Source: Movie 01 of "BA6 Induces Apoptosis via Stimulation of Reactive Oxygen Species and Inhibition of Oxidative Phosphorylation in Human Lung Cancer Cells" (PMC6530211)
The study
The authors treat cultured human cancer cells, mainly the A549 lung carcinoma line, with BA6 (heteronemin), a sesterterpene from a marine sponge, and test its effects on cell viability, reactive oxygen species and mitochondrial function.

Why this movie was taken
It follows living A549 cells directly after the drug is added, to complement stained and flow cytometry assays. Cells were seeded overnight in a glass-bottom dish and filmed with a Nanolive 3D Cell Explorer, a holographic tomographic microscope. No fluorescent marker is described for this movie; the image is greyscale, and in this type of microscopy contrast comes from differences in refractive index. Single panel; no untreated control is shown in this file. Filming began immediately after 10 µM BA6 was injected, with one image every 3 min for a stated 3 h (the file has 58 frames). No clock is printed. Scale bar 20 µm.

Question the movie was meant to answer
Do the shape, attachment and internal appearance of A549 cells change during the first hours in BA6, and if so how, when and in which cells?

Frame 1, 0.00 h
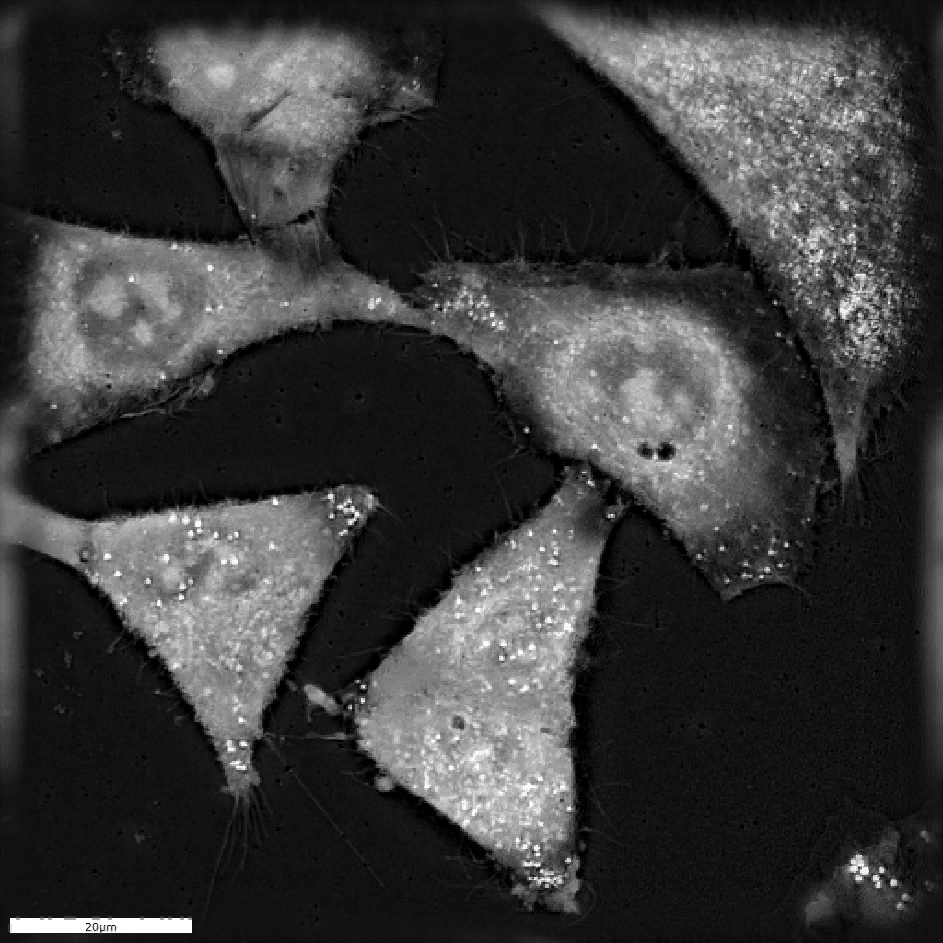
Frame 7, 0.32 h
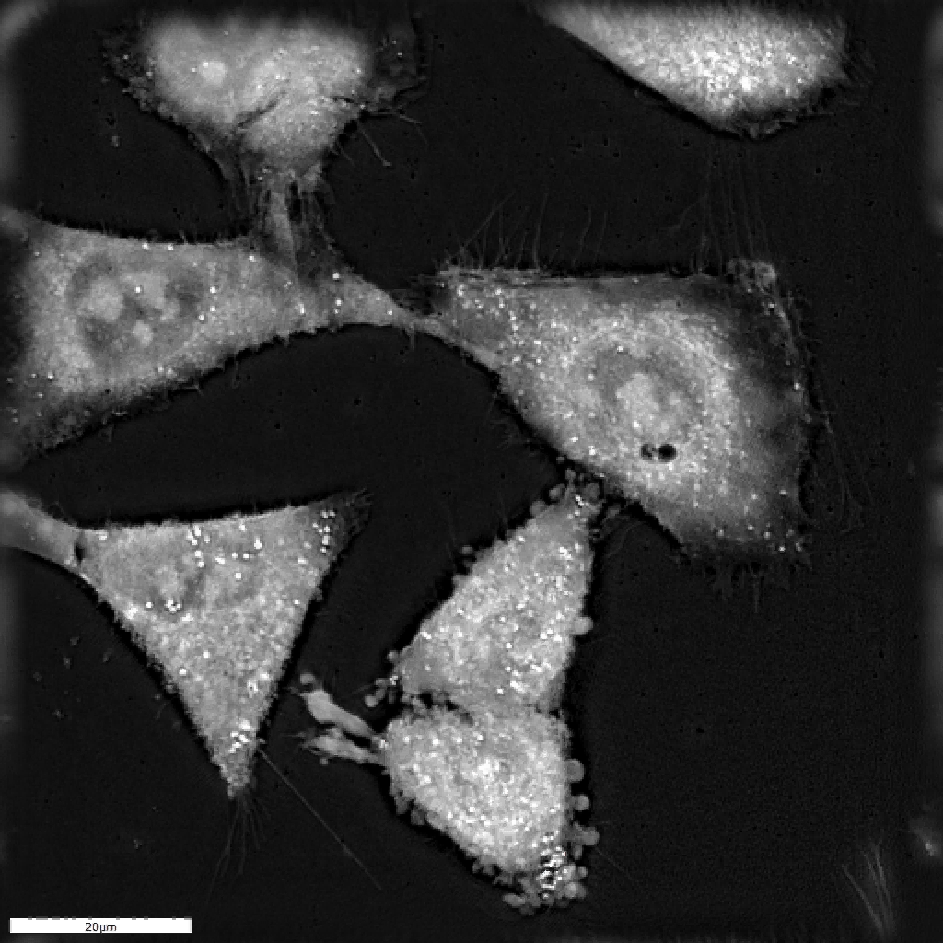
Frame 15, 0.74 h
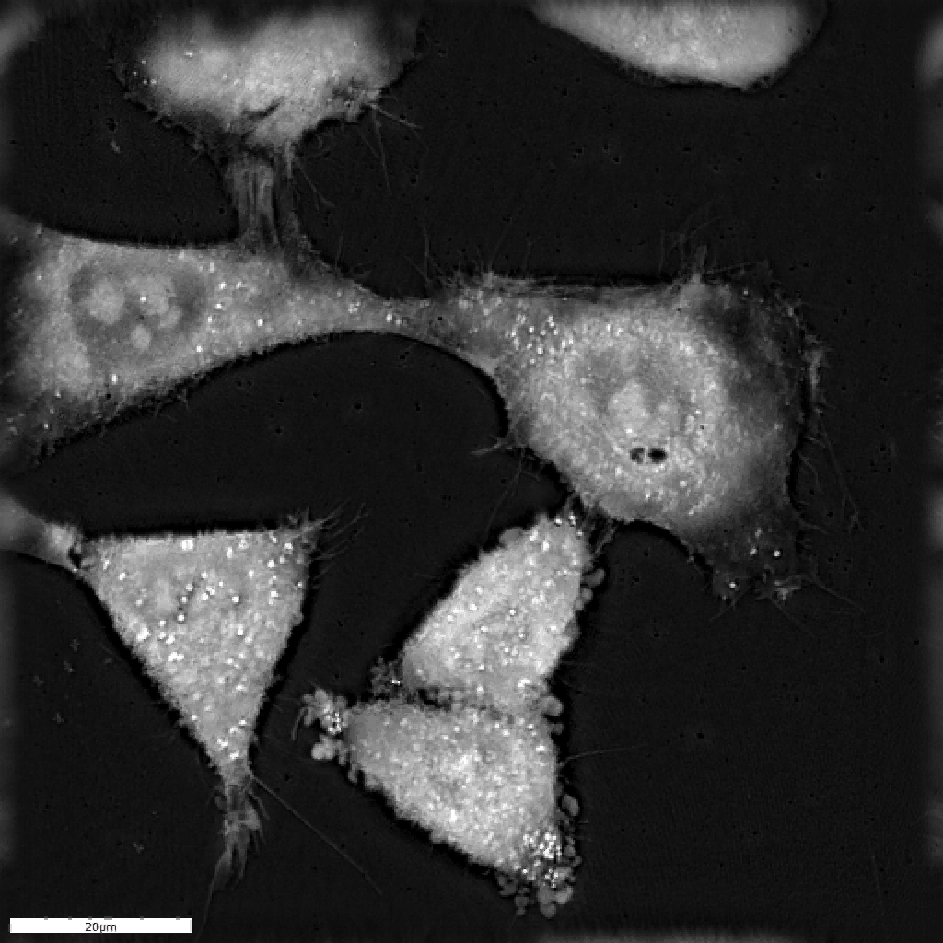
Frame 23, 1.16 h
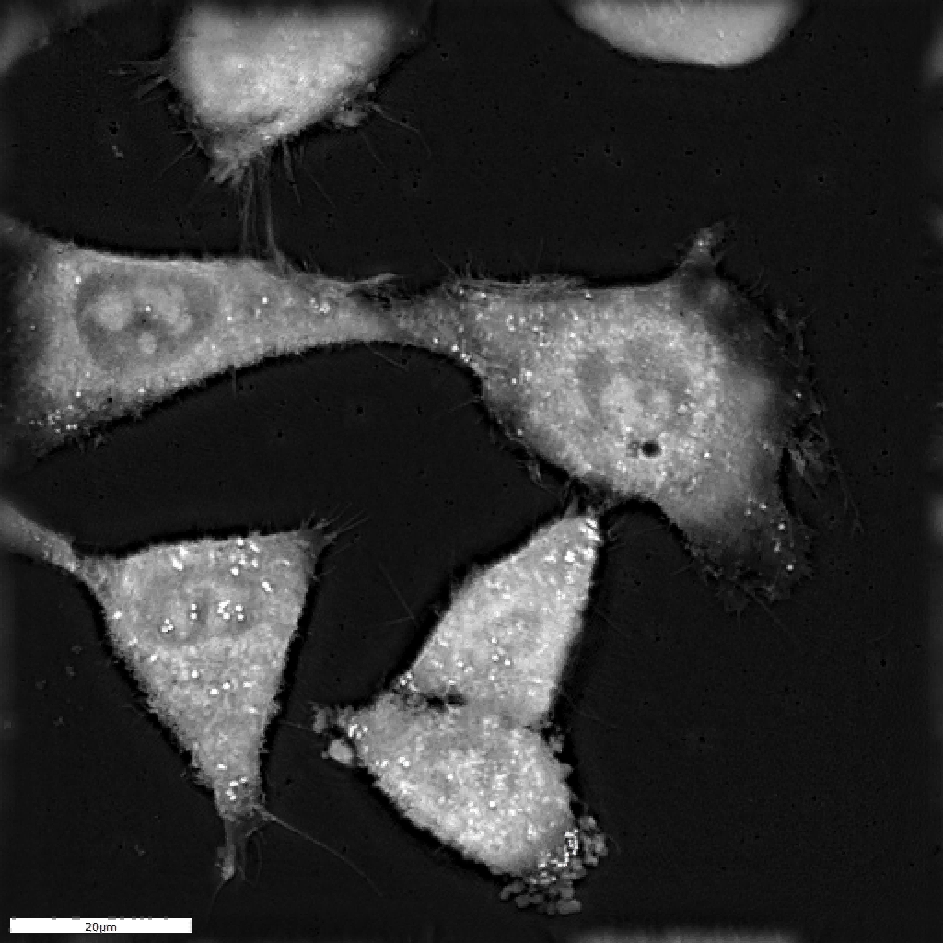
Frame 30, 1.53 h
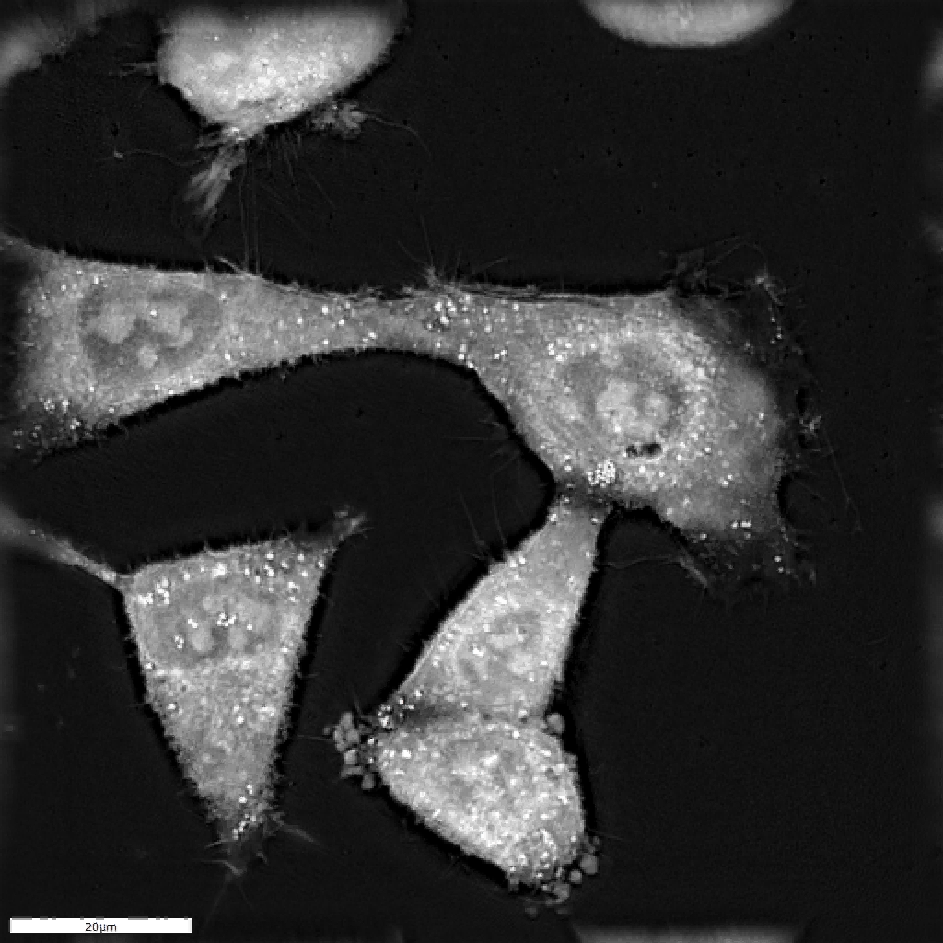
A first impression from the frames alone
A cleft opens, closes to a seam, almost disappears and returns between two nuclei. Seen: at 0.00 h the pair looks like one triangle with no continuous boundary. A bleb-lined cleft opens by 0.16-0.32 h, closes to a seam by about 1.7-1.95 h, and is hard to see at 2.26-2.47 h. It is distinct again with blebs at 2.53-2.63 h, and an outer notch sharpens near 3 h. Inference: a cell-cell junction may be opening and resealing with contraction. Two other readings are sisters after incomplete abscission, or one binucleate cell whose furrow-like constriction forms and regresses. The notes assume two cells, but no membrane label shows this.

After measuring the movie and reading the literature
One touching cell pair parts, then rejoins
In a film started just after a drug was added, one pair of touching lung cancer cells blebbed and pulled partly apart, then lost most of the blebs and pressed together again within about two hours, but with no untreated film the cause is unknown and other cells in view behaved differently.

What cannot be settled comes first. There is no vehicle-injected film, membrane label, continuity test or caspase reporter, and only one pair in one movie. Cause, cell identity, junction state and death programme are therefore untested.

What is seen is a real opening and closing in the lower central pair (1 of 1). In frame 1 it looks like one triangle and no seam is measurable, although a smooth sheet from the upper half meets a granular lower half. Within 15 minutes that sheet withdraws and a bleb-lined dark line crosses the width. The trough deepens from 0.19 to 0.41 by frames 16-23 and falls back to 0.22 or less from frame 32, against 0.07-0.11 in a neighbouring cell. Near-background pixels rise from none to 1741 at 0.47 h and fall to about 40. Blebs drop by two thirds to three quarters from their peak.

The later sequence is weaker than first described. The seam is sharp at 2.32 h, inside the period when it was said to be nearly lost. The 'return' at 2.53-2.63 h is mainly edge notches, with no reopened centre and few blebs. Some flicker follows image sharpness (rho 0.46).

The best reading is two neighbours that contract, bleb, partly separate and spread back into contact. Sisters after late abscission remain possible, and a binucleate cell is unlikely but not excluded. Several results oppose a simple contraction rule: body area falls again after 2 h without a comparable gap, fast changes in gap and blebs are uncorrelated, and the order of gap and blebs cannot be resolved because gap measures peak both before and after blebs.

The response is not general in this field. Two other contacts opened and did not re-form by 3 h, one never opened, and the triangle and two middle upper cells showed no comparable blebbing. Re-closure is thus 1 of 3 opened contacts.

The paper's legend describes two cells making many apoptotic bodies within 30 minutes. It does not mention that bleb numbers later fall and the contact returns. For this pair, early blebbing alone does not show committed apoptosis; these cells may still die later. Figures 2(j) and 6 show dying or rounded cells described as 24 h, which does not conflict.

Reversible contraction and blebbing is known: virus-infected HeLa cells contract, bleb and re-spread, and blebbing reverses after washout of death stimuli. Heteronemin is reported to alter actin and talin. What is left is one new example, useful mainly as a caution about the movie's legend.

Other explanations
1. Sister cells after late or incomplete abscission (about 0.15). For: similar, adjacent nuclei and no measurable seam at frame 1. Against: broad contact, no thin bridge or midbody-like body seen. History before frame 1 is missing.
2. One binucleate cell with a regressing furrow (about 0.07). For: no measurable seam in frame 1 and little seam contrast in 52-58. Against: halves differ in texture at frame 1, bleb-lined dark material spans the width by frames 5-6, and a sharp line is present at frame 45. Not formally excluded.
3. Focus or slice change (about 0.03 for the main event). For: rho 0.46 between fast seam and sharpness changes. Against: outlines change and blebs line an opening of up to 1741 near-background pixels. It is likely to explain part of the late flicker.
4. Cause, separate from the above: BA6, solvent, injection, temperature or light. Cannot tell.

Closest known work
Nearest: PMC5425256 (passages opened). HeLa cells contract and bleb independently of apoptosis, peak near 3 h 40 min and re-spread, through RhoC-ROCK. Same: reversible contraction and blebbing. Differs: viral trigger, single-cell area, no neighbour gap in the passages read.
PMC6170572 (passages opened): shrinkage and blebbing reverse after a death stimulus is washed out. Differs: no washout and no caspase evidence here.
PMC9016622 (passages opened): thrombin-induced myosin-II-dependent blebbing; spontaneous blebs retract within about 2 min. Differs: no contact gap in the passages read.
PMC6025351 (passages opened): heteronemin changes actin, talin phosphorylation and cell surface in Molt4/HEK293 cells. Same drug; no reversible contact in the passages read.
PMC4450260, PMC7803406: search summaries only.
Left as new: one pair's contact gap opening and closing, with blebs falling, while the medium is described as containing heteronemin.

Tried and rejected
Seam path with one control window, replaced by many null windows. Notch-anchored seams unstable; that call is kept only for bleb area and approximate notch rows. A check returned nothing. Solidity and hull width mix blebs with body. Triangle-cell areas include neighbouring processes; that cell was judged by eye instead. The lag of gap behind blebs failed a second test and is withdrawn. Whether blebs retract or detach was not tracked; 3-min sampling is too slow, so only their net fall is claimed. Pair area is cut at row 575. Nine literature searches were run; the first report's 'eight' was wrong.

